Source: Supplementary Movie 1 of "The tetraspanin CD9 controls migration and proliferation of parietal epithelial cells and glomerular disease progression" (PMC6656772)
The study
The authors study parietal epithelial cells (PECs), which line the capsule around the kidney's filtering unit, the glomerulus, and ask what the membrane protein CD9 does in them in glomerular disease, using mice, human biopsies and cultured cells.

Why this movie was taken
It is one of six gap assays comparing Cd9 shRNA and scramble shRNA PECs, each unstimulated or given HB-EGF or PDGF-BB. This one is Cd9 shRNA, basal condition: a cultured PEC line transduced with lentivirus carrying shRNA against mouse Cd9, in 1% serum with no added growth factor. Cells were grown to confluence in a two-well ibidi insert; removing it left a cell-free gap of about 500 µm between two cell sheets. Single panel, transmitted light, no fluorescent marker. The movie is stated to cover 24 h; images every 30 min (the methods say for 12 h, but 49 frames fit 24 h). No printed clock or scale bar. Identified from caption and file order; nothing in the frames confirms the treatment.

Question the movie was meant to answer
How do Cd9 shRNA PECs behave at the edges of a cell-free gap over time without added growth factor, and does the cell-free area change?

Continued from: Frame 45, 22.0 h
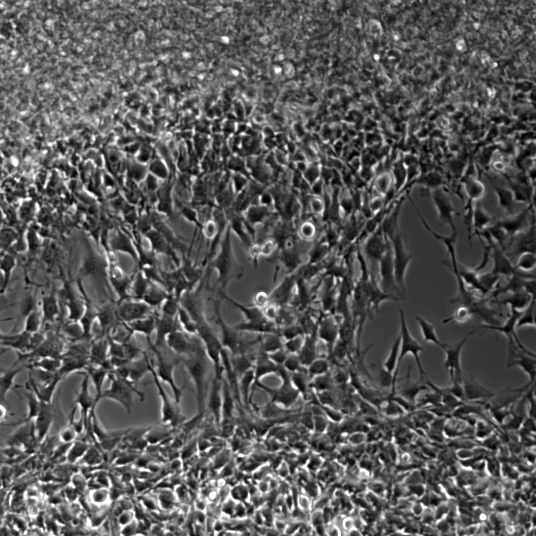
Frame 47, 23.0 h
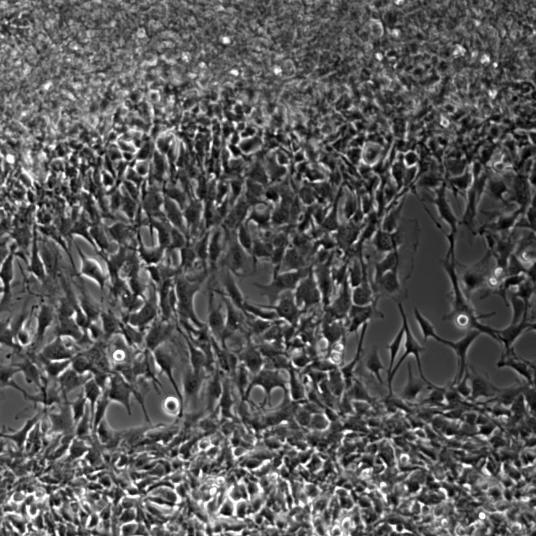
The cells now close the opening beside the central bridge mainly by re-spreading. The lobed cluster, the sphere and the doublet there are gone by 22.5 h, and by 23.0 h broad, dark cells fill much of the space around a long, curved border cell. This weakens my suggestion of blebbing death for the cluster, though neighbours could have covered it. The cell held by thin strands also gives way to elongated cells, consistent with retraction fibres guiding re-spreading.

At the large pocket, the concave inner flank now sends a broad, thin lamella into the space, so contraction there did not block protrusion. A branched cell from the opposite sheet meets the chain beside the sphere by 22.5 h and stays connected at 23.0 h, a crossing that has at least outlasted one interval.

Rounding continues elsewhere, including a new sphere beside the opening at the smooth margin, while one broad cell contracts to a spindle and exposes a new hole. The margin itself barely moves, so closure remains incomplete.

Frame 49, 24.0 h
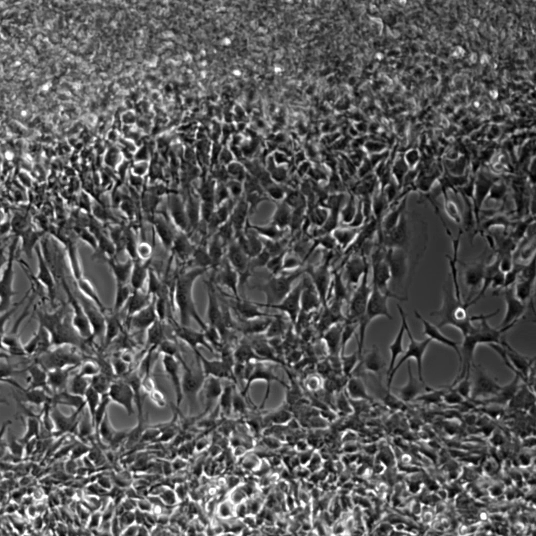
The sheets end the 24 h still incompletely sealed, because dividing cells exchange spread area for rounded bodies while the large pocket closes only slowly. The spindle that had contracted beside a new hole becomes two linked round bodies at 23.5 h, then two elongated cells strung along the hole's edge by 24.0 h. Its contraction was therefore probably premitotic rounding, and the hole is now wider. The sphere near the smooth margin gives a ragged pair, then two touching, elongated bodies, so its brief blebbing fits cytokinesis better than death.

At the large pocket, the thin lamella gains little ground. The crossing holds, but its upper cell rounds up and the link narrows to a beaded strand, probably under tension.

Cd9 shRNA cells thus migrate and probably divide without added growth factor, turning one gap into scattered pockets. In the companion movie of unstimulated scramble shRNA cells, a gap of similar area is almost filled by 10 h. That fits slower closure after CD9 loss, although one movie of each cannot establish the cause.

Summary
Parietal epithelial cells close this gap by combining collective advance, crawling by individual cells and probable division. From 0.5 to 6.5 h, border cells spread lamellae, probably actin-driven, and then move their cell bodies forward. Rows behind them stretch toward the space. The packed sheet advances broadly, about twice as far as the other in the first 3.5 h; the other relies more on pointed groups and single leaders.

From about 9 h, leaders touch across the gap. Both ends are bridged by 11.5 h and the centre by 15–16 h, turning one gap into separate pockets. Many early links are only thin processes that break, slip or re-form, probably because tension exceeds immature adhesion.

After about 17 h, rounding becomes conspicuous at the front. Some rounded cells become doublets and then elongated cells, which suggests mitosis. Rounding withdraws spread area and reopens holes; re-spreading fills them. By 24 h most of the gap is occupied, but scattered holes and a partly subdivided large pocket remain.

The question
Without added growth factor, these cells migrate from both edges and substantially reduce the cell-free area. It falls from about half the field at 0 h to about 14% at 11.5 h and 6% at 18 h, stays level until about 20.5 h while the large pocket reopens, and ends near 3%, not counting the smallest holes. Most loss is therefore early; later frames show partitioning, reopening and incomplete sealing.

The companion movies give the comparison. Unstimulated scramble shRNA cells start from a similar area, lose it about twice as fast between 0.5 and 8 h, and fill the gap almost completely by 10 h. Cd9 shRNA cells given HB-EGF still have open pockets at 24 h, whereas with PDGF-BB their large free areas are gone by about 14 h, with small holes lasting longer. This fits slower migration after CD9 loss and a weak response to HB-EGF. It remains one movie per condition; knockdown is not visible, and starting density may differ. This movie also cannot separate migration from proliferation quantitatively, and 1% serum may itself provide cues.

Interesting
Bright rounded cells are much commoner at the front from 17 h onward than before 12 h. This could be cell-cycle entry after release from crowding, with mitosis transiently reopening space. Division is likely in several cells, but the delayed wave is uncertain. A histone reporter, EdU and a cell-cycle blocker, in knockdown and scramble cells, would test it.

Cell contacts break repeatedly between 12.5 and 22 h, a stage of long-lived pockets that the unstimulated scramble cells do not show. Junctions or matrix adhesions may mature too slowly to bear the tension. I am confident that links are lost, but unsure why. The effect of CD9 is not the same in all epithelia: in keratinocytes, lowering CD9 promotes migration [PMC3797697]. Imaging junction and integrin markers with traction forces, plus CD9 rescue, would help.

The two sheets advance differently, and one smooth margin hardly moved for hours while neighbouring cells crossed from elsewhere. Density, leader scarcity or a contractile actin cable could explain this. The asymmetry is clear, but its cause is speculative. Equal seeding, live actin imaging and local laser cutting of the margin would distinguish these.

